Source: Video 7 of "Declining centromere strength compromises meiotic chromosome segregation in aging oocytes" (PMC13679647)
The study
The authors examine centromeres and spindles in oocytes from young and older female mice. They use TRIM-Away (the protein TRIM21 plus an injected antibody, which sends the antibody's target for degradation) to remove the centromere protein CENP-A, and add back another centromere protein, CENP-C, to test what each does in meiosis.

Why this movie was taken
It is a control for the add-back experiment. A prophase-arrested mouse oocyte not lacking CENP-B was injected with TRIM21 mRNA, control IgG instead of the CENP-A antibody, and mRNA for mNeonGreen alone instead of mNeonGreen-CENP-C. It was then released from arrest and filmed live by confocal microscopy. Chromosomes are magenta (H2B-mScarlet); mNeonGreen and the spindle are not shown. Single panel; one z-stack every 6 min; the printed clock runs from 0.0 to 14.2 h, with 0 h at germinal vesicle breakdown (GVBD, breakdown of the oocyte nucleus). Scale bar 10 µm.

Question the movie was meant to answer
How do the chromosomes of a control oocyte move and arrange themselves over time after GVBD, and do they all behave alike?

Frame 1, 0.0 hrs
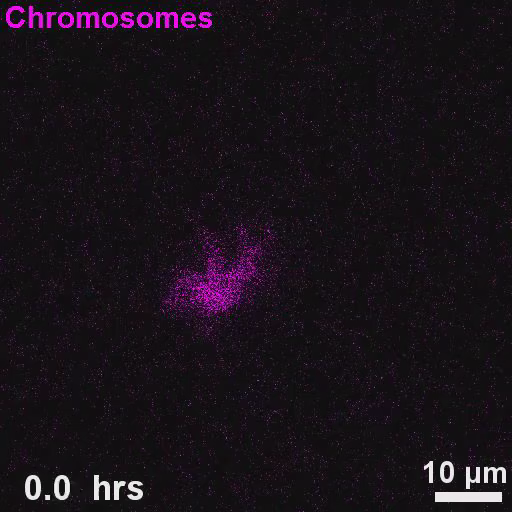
A mouse oocyte leaving prophase arrest carries 20 bivalents, each a pair of homologous chromosomes held together by crossovers and cohesin. Once Cdk1 activity rises, the nuclear envelope breaks down and the chromosomes meet cytoplasmic microtubules. In mouse oocytes generally, a spindle without centrioles then forms around them over several hours, becomes bipolar, aligns the bivalents and moves to the cortex. The homologs separate in anaphase I, and one set goes into the polar body. Kinetochores drive alignment. They are built on CENP-A chromatin, where CENP-C links the centromere to the microtubule-binding proteins. Here TRIM21 is present, but control IgG gives it no CENP-A to degrade and mNeonGreen alone adds no CENP-C, so the oocyte tests whether injection and expression by themselves disturb meiosis.

At GVBD, H2B-mScarlet marks one irregular chromatin cluster about 15 µm across, densest on one side with short projections on the other. The chromosomes are therefore still gathered, probably much as they lay in the nucleus, with no sign of a plate. Individual bivalents cannot be resolved because the signal is weak and noisy, and no separate body stands out above the noise elsewhere in the oocyte.

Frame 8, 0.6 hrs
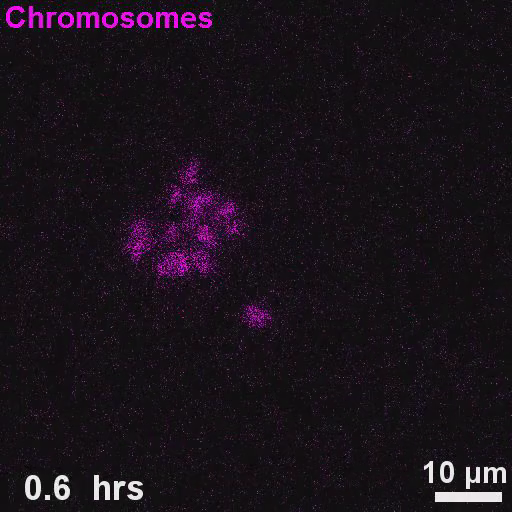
The chromosome mass is breaking up into separate bodies as the bivalents compact and lose their close contacts, which fits early prometaphase. Over about half an hour the H2B-mScarlet cluster lobes, gaps open within it, and it becomes a loose group of about ten bodies. That is fewer than 20, so some probably hold several bivalents or overlap. In mouse oocytes, young microtubules and their motors push and pull bivalents apart at this stage. That probably contributes here, but the spindle is not shown.

The chromosomes do not all behave alike. One body, about 4 µm across and probably one or two bivalents, forms the edge of the mass, detaches by 0.5 h and now lies about 11 µm from its nearest neighbours. It barely moves while the main group shifts the other way, so it looks left behind rather than ejected; drift of the whole oocyte alone cannot open this gap. It may lack effective microtubule links to the group.

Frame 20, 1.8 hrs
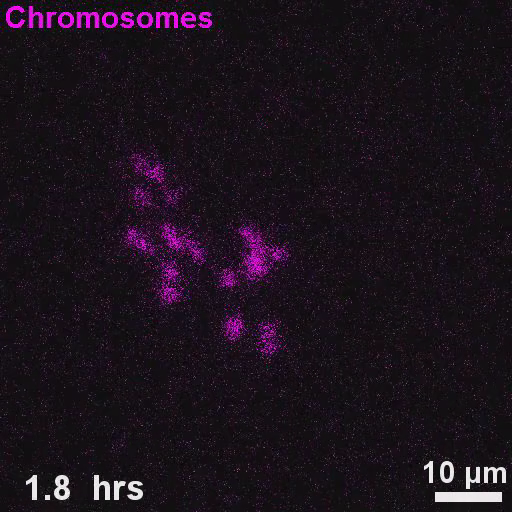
The oocyte's bivalents separate further and spread through the cytoplasm, still in early prometaphase. At 0.8 to 1.0 h most of them ring a sparser centre, with about 15 bodies now distinguishable. In mouse oocytes, microtubules and kinesins commonly push chromosomes to the surface of a growing microtubule ball. That would explain this arrangement, though the ball is not shown here.

The ring is short-lived. From 1.2 h it opens into shifting groups, and by 1.8 h the chromosomes span roughly 35 µm, with two looser groups and two bodies beyond them. Neighbours rearrange between time points, and no plate or common axis appears, so stable, balanced kinetochore attachments are unlikely yet.

The lone body is no longer isolated: the group expands toward it while it drifts slightly inward, and a second body lies beside it by 1.4 h. Its separation was therefore temporary, which weakens the earlier suggestion that it lacked effective microtubule links.

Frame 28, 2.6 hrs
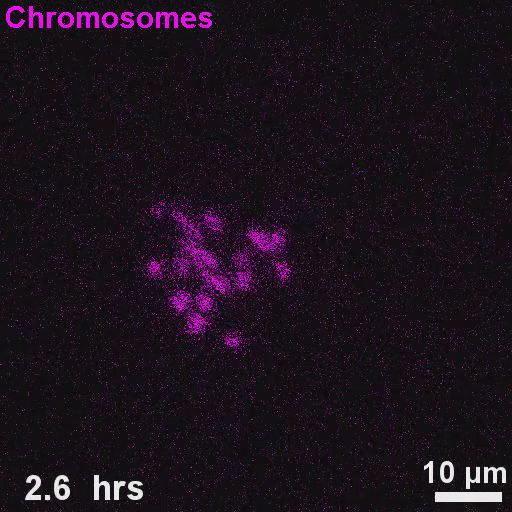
The bivalents are now drawing together, reversing the earlier spread. Their span holds near 35 µm until about 2.0 h, then shrinks to roughly 28 µm at 2.3 h and 23 µm at 2.6 h, and the two loose groups merge into one cluster of about 15 distinguishable bodies. Both ends of the spread come in: the far end of the larger group moves inward by about 7 to 8 µm and the opposite end by about 4 to 6 µm. In mouse oocytes, motors gather microtubule organising centres and microtubules into one spindle, and chromosomes move along its fibres. Contraction from both ends is what such gathering toward a shared centre would produce, though rotation of the group in depth could add to the apparent shrinkage.

Gathering is not yet alignment. Bodies still change neighbours, a few remain at the edges, and no plate forms. Several elongated bodies share an oblique tilt at 1.9 to 2.1 h, perhaps an early sign of bivalents being pulled along a common axis, but touching neighbours could look the same. The two outlying bodies no longer stand apart as a pair; only one small body is slightly detached at that end.

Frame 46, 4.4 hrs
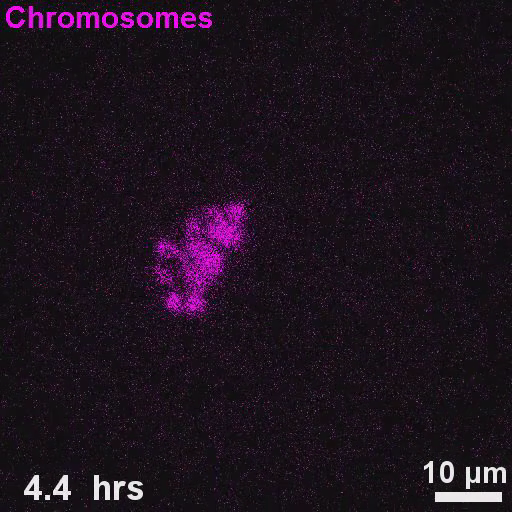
The bivalents are condensing from a loose cluster into a dense oblique band, which suggests that the spindle is becoming bipolar and starting to align them, as mouse oocytes usually do over these hours. The main group narrows by 2.9 h and loosens again by 3.2 h. From 3.8 h a nearly continuous core forms and largely keeps its tilt, reaching about 19 µm long and 7 µm wide by 4.4 h. A steady axis is what balanced pulling on homologous kinetochores would produce. The band is probably an immature plate seen from the side, but without the spindle, chromosomes strung along its fibres remain possible.

The bivalents do not arrive together. One body lies about 7 µm from the group at 2.9 h, and bodies on that side have joined the band by 3.8 h. On the opposite side, two bodies stand apart at 3.8 h. They or their neighbours are closer at 4.4 h but still flank the core, so congression is incomplete.

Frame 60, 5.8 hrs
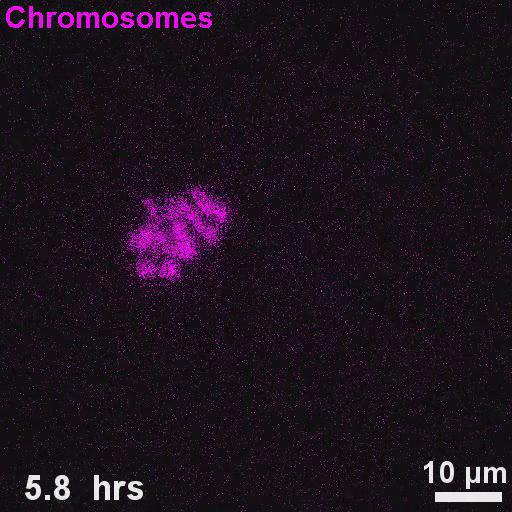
The oocyte's bivalents have become co-oriented, as expected when sister kinetochores act together and the two homologs are pulled toward opposite spindle poles. The core loosens at 4.6 h, but by 4.9 h it resolves into parallel bars, several about 6 to 8 µm long, lying across the band. This pattern persists in most later time points, so it is more than chance contact between neighbours. It strengthens the reading of a plate seen from the side and argues against chromosomes strung along the spindle, whose inferred axis follows the bars.

Congression is better but imperfect. Most flanking bodies have joined the array, now about 16 µm long, while two rounder bodies persist at one end; they could be two bivalents or the homologs of one. At 5.8 h the bars are less regular and one projection juts poleward, so bivalents probably still oscillate. The array moves about 5 µm, roughly along the inferred spindle axis. A faint haze, probably unbound H2B-mScarlet, outlines the oocyte about 70 µm across, and that outline shifts by less than 1 µm. The array's centre goes from about 8 to 13 µm from the oocyte's centre, so the spindle is probably migrating toward the nearest cortex.

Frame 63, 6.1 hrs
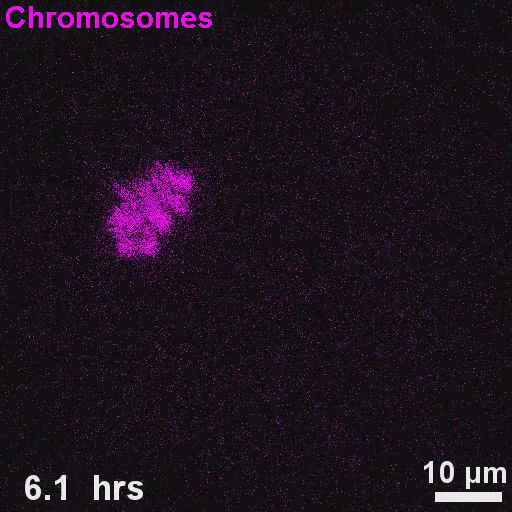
The oocyte's bivalents keep their shared orientation and stay together as an immature plate while the whole array moves toward the nearest cortex. It travels about 5 to 6 µm, roughly along the inferred spindle axis, and its length holds near 16 to 17 µm, so the chromosomes move as a unit, as a common spindle would make them. The pace is uneven: almost none by 5.9 h, 1 to 2 µm by 6.0 h and about 4 µm in the last 6 min. The oocyte's hazy outline stays put to within about 1 µm, so drift cannot account for this. The plate's centre is now about 18 µm from the oocyte's centre, up from 13 µm. Its spindle is therefore probably migrating pole-first, as actin drives it to do in mouse oocytes, though actin is not shown.

Congression improves slightly. The two rounder end bodies close up and now touch the array, and the poleward projection shortens by 6.1 h, consistent with a bivalent being pulled back toward the equator. The end pair lies at an angle to the other bars, so its attachments may lag. Individual bars are less distinct after 5.9 h, through closer packing or a slight tilt. No homologs separate, so anaphase has not begun.

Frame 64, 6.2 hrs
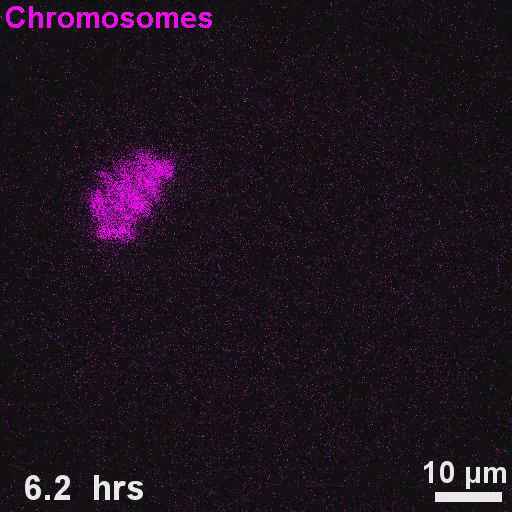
The oocyte's bivalents keep moving as one unit while holding their immature plate, so their links to a shared spindle probably remain intact. The array travels another 3 to 4 µm in about 6 min, again roughly along the inferred spindle axis, with its tilt and its length of about 16 µm nearly unchanged. The oocyte's outline still does not follow, so this is movement through the cytoplasm: the plate's centre now lies about 21 µm from the oocyte's centre and 13 µm from its edge, and the leading pole probably reaches the cortex. The pace, about 0.6 µm/min in two successive steps, is far above the plate's average before 5.8 h. In other mouse oocytes spindles speed up about eightfold shortly after anaphase onset (PMC7341875), so APC/C activation and falling Cdk1 activity may already be accelerating this one.

Within the plate, little changes. One long side becomes smoother as a body that bulged from it merges with its neighbours, which could be slight poleward-to-equator movement or a small tilt. The end pair stays attached and still lies at an angle to the other bivalents. No homologs separate.

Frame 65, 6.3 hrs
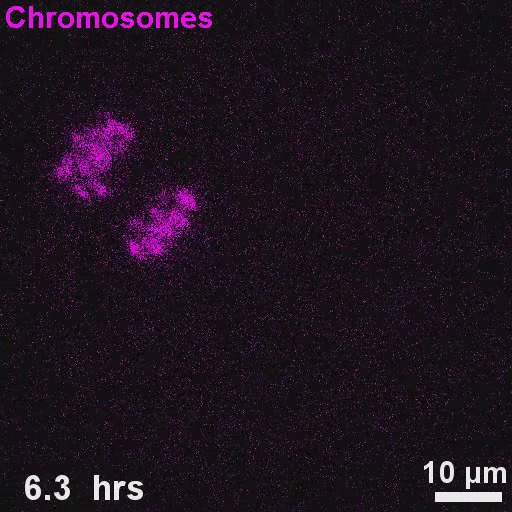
The oocyte has entered anaphase I: separase has probably cut cohesin along the chromosome arms after APC/C activation, freeing homologs to move apart. Within one 6-min interval the plate splits into two sets of similar size, their centres about 14 µm apart, or roughly 1 µm/min each on average. The midpoint shifts only about 1 µm, so both sets moved almost equally. They separate at right angles to the plate, confirming the inferred spindle axis. The "immature" plate of 6.2 h was therefore ready enough to satisfy the spindle checkpoint, despite its angled end pair.

Homologs do not move quite in step. At the end where that pair lay, two small bodies trail one set by about 2 to 4 µm; they may belong to it, or be trailing arms. No chromatin clearly remains between the sets, so the split looks clean at this resolution. Control IgG and mNeonGreen have not blocked homolog separation; polar body formation is not visible.

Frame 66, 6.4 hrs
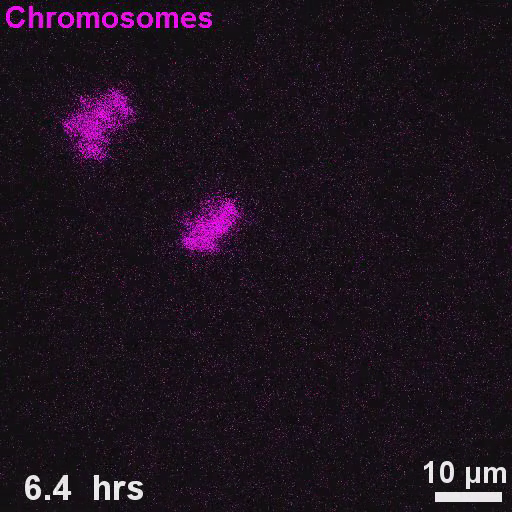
The oocyte continues anaphase I, with homologs travelling as two compact sets. Their centres are now about 22 to 23 µm apart, up from 14 µm. That is roughly 0.7 µm/min per set, slower than in the first interval. Shortening kinetochore fibres probably dominated at first. At this distance, spindle elongation (anaphase B) probably contributes too, but the spindle is not shown.

The trailing chromatin catches up: the two small bodies fuse into one lobe joined to their set, so they were probably slow members or arms rather than failed segregation. The lobe still projects from that set, while the other set tightens into a denser bar about 11 µm long. No chromatin remains visible between them.

The set carrying the lobe now reaches the oocyte's hazy edge, while its partner is carried deeper, about 12 µm from the oocyte's centre. The midpoint shifts about 4 to 5 µm, whereas the oocyte's outline moves only 1 to 2 µm, away from the leading set. Most of the shift is therefore movement of the whole spindle, as expected when anaphase proceeds against the cortex and begins to push out a polar body (PMC6168559).

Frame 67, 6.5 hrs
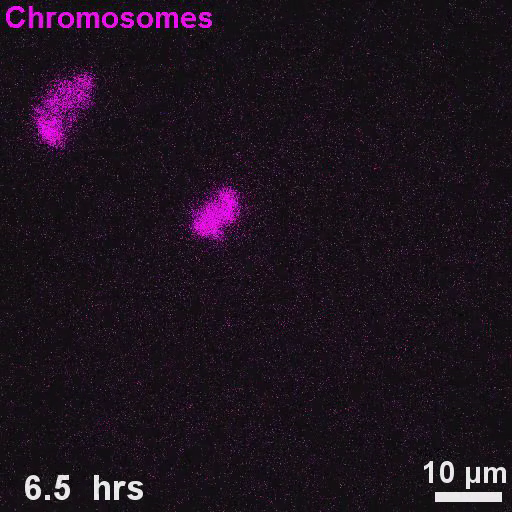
The oocyte is in later anaphase I, and homolog separation is slowing as one set leaves the cell's round outline. The centres of the two sets are now about 27 to 28 µm apart, up from 22 to 23 µm. That is roughly 0.4 µm/min per set on average, compared with 0.7 and then 1 µm/min earlier. Spindle elongation probably accounts for much of this later movement, since kinetochore fibres should already be short, but no microtubules are visible to test it.

The set that carried the lagging lobe moves about 5 to 6 µm and the other only about 2 µm. The first now lies about 6 µm beyond the oocyte's hazy edge, so the cortex must be protruding around it: this is the forming polar body. In other mouse oocytes actin-driven spindle movement during anaphase makes this protrusion (PMC6168559), which probably explains the asymmetry. The lobe now forms the end of a continuous curved bar about 12 µm long, further evidence that those chromosomes were slow rather than missegregated. The other set compacts to about 9 µm. No chromatin is visible between them. Completion of cytokinesis cannot be judged from the haze.

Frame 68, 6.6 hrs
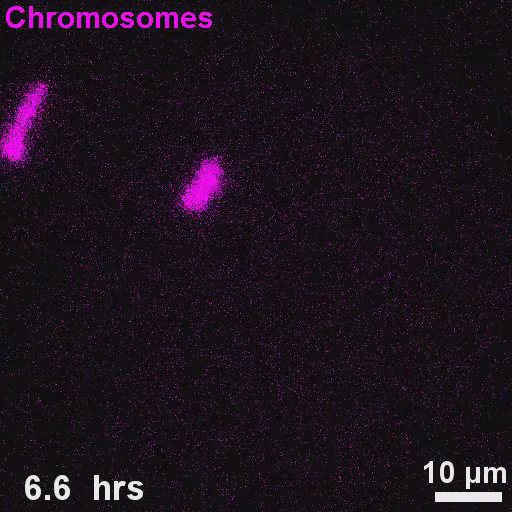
The oocyte's homologs have nearly finished separating, so anaphase I is probably giving way to late anaphase or telophase. The two sets' centres lie about 28 µm apart, within about 1 µm of the previous spacing, whereas they gained about 5 µm in the interval before. Spindle elongation has therefore probably almost stopped.

The chromosomes still move, now mainly as a coupled pair. The line joining the sets turns by about 15° and their midpoint shifts about 4 µm. Both bars stay roughly perpendicular to that line, so the sets turn together, as they would if a spindle still linked them. Turning of the whole oocyte in the image plane is unlikely, because the sets move in opposite directions around its centre. The outer set is now about 9 µm beyond the oocyte's edge and the inner one is about 4 µm nearer the cortex than before. Polar body extrusion therefore probably pulls the linked pair outward.

The set that carried the lobe straightens from a broad curve into a narrow bar about 12 µm long, with no trailing chromatin. Closer packing or an edge-on view could explain this. The other remains about 8 to 9 µm long and thicker.

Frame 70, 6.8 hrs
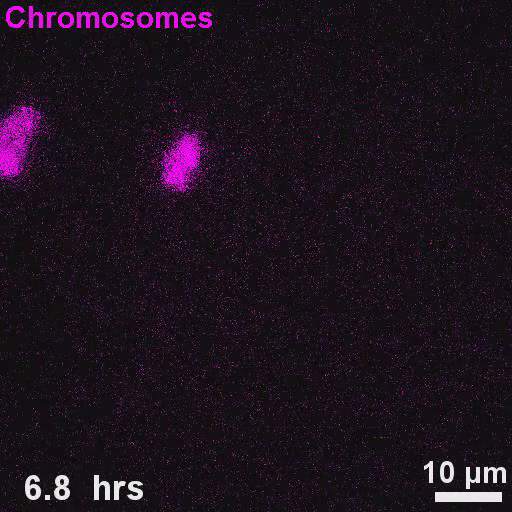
The oocyte's chromosomes have stopped separating and now mostly turn together, which fits late anaphase or telophase I. The line joining the two homolog sets rotates by about another 10°, at a similar pace in both 6-min steps, as one set moves one way and its partner the other. The bars turn the same way, so a remaining central spindle probably still links them. In a control oocyte of this study with labelled microtubules (Video 3), a dense central spindle joins the sets for about an hour after anaphase.

The apparent spacing falls from about 28 to 25 to 26 µm. The inner set moves about 5 µm nearer the cortex while the outer set stays 9 to 10 µm beyond it, so the retained chromosomes are probably relaxing toward the polar body site. Tilt in depth may add to this, and the outer set, the one that carried the lobe, is now cut by the field edge.

That set also changes from a narrow bar to a body about 5 to 6 µm wide with patchier H2B-mScarlet signal. It is probably being seen less edge-on, but early loosening of its chromosomes is possible. The other set stays compact at 8 to 9 µm. No chromatin lies between them.

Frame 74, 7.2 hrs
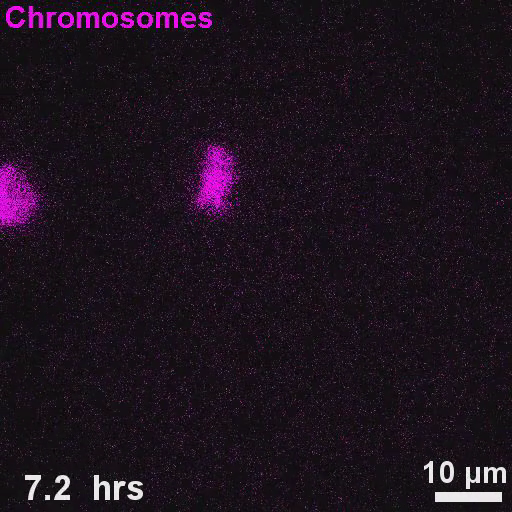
The oocyte's retained homolog set, the inner one, makes a brief excursion back into the cytoplasm while the polar body set stays outside the cell's hazy edge. The line joining them turns about another 15° by 7.1 h as the outer set moves steadily past an almost stationary partner. The inner set then moves away, mainly between 7.0 and 7.2 h, going about 6 µm deeper, and the spacing rises from about 23 to 30 µm, although clipping of the outer set hides its true centre. The central spindle may still be pushing on this set, or cytokinesis may be releasing it; tilt in depth could add to the gain. The two sets no longer move as a rigid pair, so their link is at least bending or weakening.

The sets also change differently. The outer set becomes rounded and about 9 µm across, consistent with clumping or a more face-on view. The inner set briefly looks uneven, then lengthens to about 11 µm, perhaps loosening before meiosis II or simply turning.

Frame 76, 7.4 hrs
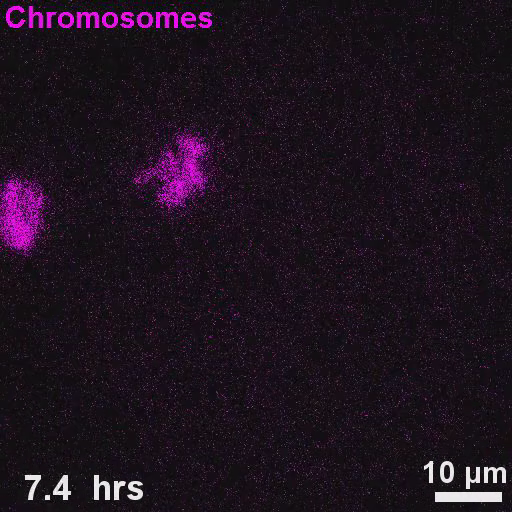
The oocyte's inner homolog set is loosening, probably as it passes from meiosis I toward meiosis II. Its smooth bar, about 11 µm long, widens on the side facing its partner by 7.3 h. By 7.4 h it is a lobed cluster about 10 µm across, with gaps and a projection of 3 to 4 µm, perhaps one or a few chromosomes or their arms. Mouse oocytes normally go on to meiosis II without rebuilding a nucleus, and a new spindle gathers the retained chromosomes. New microtubules could be pulling these apart, although a turn toward a more face-on view could reveal some of the gaps.

The polar body set, now mostly in view just outside the oocyte's hazy edge, stays a compact oval about 11 µm long. The two sets therefore differ although both finished anaphase together, probably because the retained one is in the large cytoplasm that builds the next spindle.

The inner set returns about 4 µm toward the cortex, and the spacing falls from about 30 to 25 µm, so its move into the cytoplasm by 7.2 h was brief rather than renewed spindle elongation.

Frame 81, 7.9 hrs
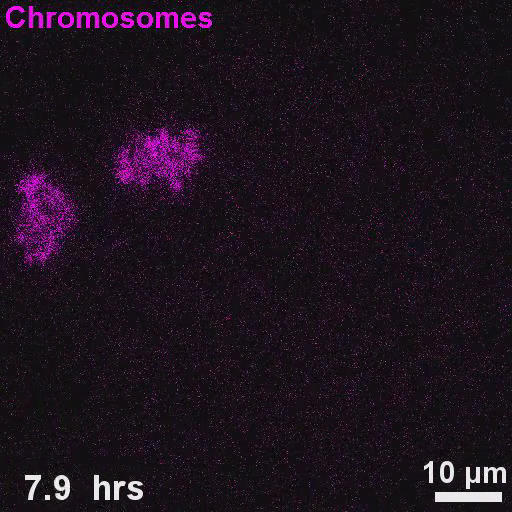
The oocyte's inner homolog set is behaving like chromosomes in prometaphase II, with separate bodies spreading and regathering. It first splays into branches with a small body detached toward its partner, then at 7.7 h opens into a ring about 12 to 13 µm across with a sparse centre. This recalls the ring of prometaphase I and suggests that a new microtubule ball is pushing dyads (sister-chromatid pairs) to its surface. In a control oocyte of this study with labelled microtubules (Video 3), such a ball carries the retained chromosomes at a similar delay after anaphase. The hollow shrinks at 7.8 h and closes by 7.9 h into an uneven band about 13 µm long, perhaps dyads starting to gather on a bipolar spindle. A ring turning edge-on could look similar.

The polar body set resolves no individual bodies, but lengthens to about 14 µm and becomes patchier and dimmer, so its chromatin is probably loosening too, more slowly. The spacing of the sets falls to about 19 µm as the polar body set comes to rest against the oocyte's hazy edge and the retained set moves about 3 µm nearer the cortex, though tilt could contribute.

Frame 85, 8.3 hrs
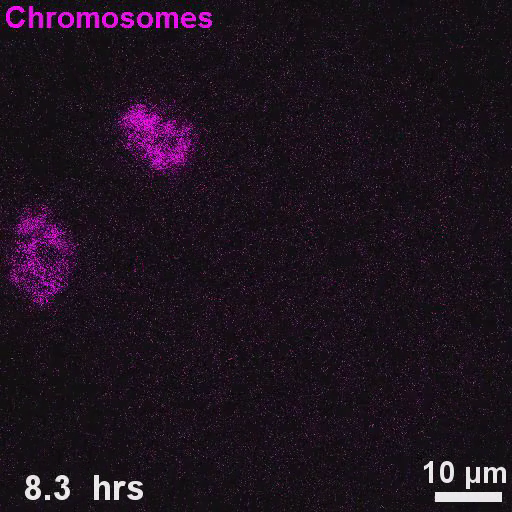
The oocyte's inner set is gathering again, probably as dyads congress on a forming meiosis II spindle. At 7.9 to 8.2 h its bodies form an uneven block about 13 µm long, with several prongs projecting on the side toward the partner set. By 8.3 h these prongs are drawn in, and the set is a smoother band about 12 to 13 µm long and 6 to 7 µm wide. Most of the narrowing and tilting comes in the last 6 min. It could be an early metaphase II plate, but turning edge-on would look similar, so alignment is unproven.

The polar body set develops a sparse centre, a hollow about 3 µm across by 8.3 h, and stays dim and patchy. Its chromosomes are therefore also spreading, so a ring does not require the retained cytoplasm. Microtubules may drive this: in Video 3 of the same study, where they are labelled, a control polar body keeps them beside its chromosomes for hours.

Spacing rises steadily from about 19 to 25 µm as the joining line turns by nearly 20°. The polar body set slides along the oocyte's edge one way, by about 6 µm, while the retained set shifts slightly the other way and outward. Turning of the whole oocyte in the image plane would carry both the same way, so the two move relative to each other, unless rotation in depth contributes.

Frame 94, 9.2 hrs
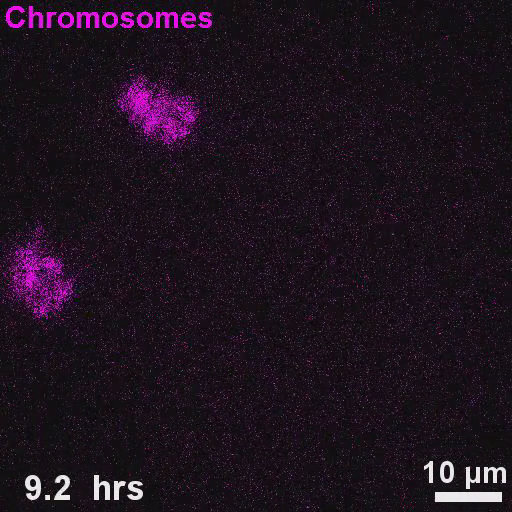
The oocyte's inner set is holding together as a compact band, which fits dyads kept near the equator of a meiosis II spindle. The band stays about 12 to 14 µm long with a similar oblique tilt for nearly an hour, so the 8.3 h narrowing was probably more than a brief edge-on turn. It slims at 8.5 h, then widens again to about 7 to 8 µm with a lobed outline, so dyads probably still shift, or the band tilts. A mature metaphase II plate is not proven.

The edge set contracts from about 15 to 12 µm, excluding a thin prong that persists from 8.6 h, perhaps a chromosome or its arms. Its hollow shrinks after 8.7 h to a small gap. Its chromosomes may be regathering less orderly, as expected in a polar body, though turning could contribute.

Spacing rises from about 25 to 30 µm, mostly between 8.7 and 9.1 h as the inner set moves away. Both sets remain intact, so this is movement of whole sets, not sister separation.

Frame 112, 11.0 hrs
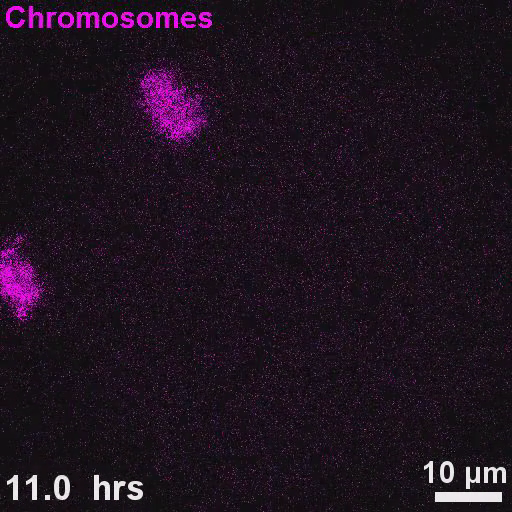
The oocyte's inner set now behaves like dyads held at the equator of a meiosis II spindle, probably in or near metaphase II. By 9.5 h it slims from about 8 to 5 µm wide while staying 12 to 14 µm long, and it is smoothest at 10.1 h. It keeps a bar-like form for nearly two hours with no sister separation. In unfertilised mouse oocytes, Emi2 restrains APC/C and preserves sister cohesion, which would explain this stability. The bar bends slightly at 10.4 h and widens to about 7 µm by 11.0 h, so dyads may still oscillate, or the plate tilts.

The polar body set never forms a bar. It keeps gaps until 9.8 h, then becomes denser, and its prong persists. Its chromosomes are intact but less ordered, although the field edge cuts it from 10.1 h.

The retained set stays about 6 to 7 µm inside the oocyte's hazy edge and slides a few micrometres along it, away from the polar body. This, with a small outward step of the polar body set at 10.1 h, takes the spacing from about 30 to 35 µm. The whole oocyte also turns slightly at 10.1 h, when both sets swing the same way, but turning in the image plane cannot change the spacing.

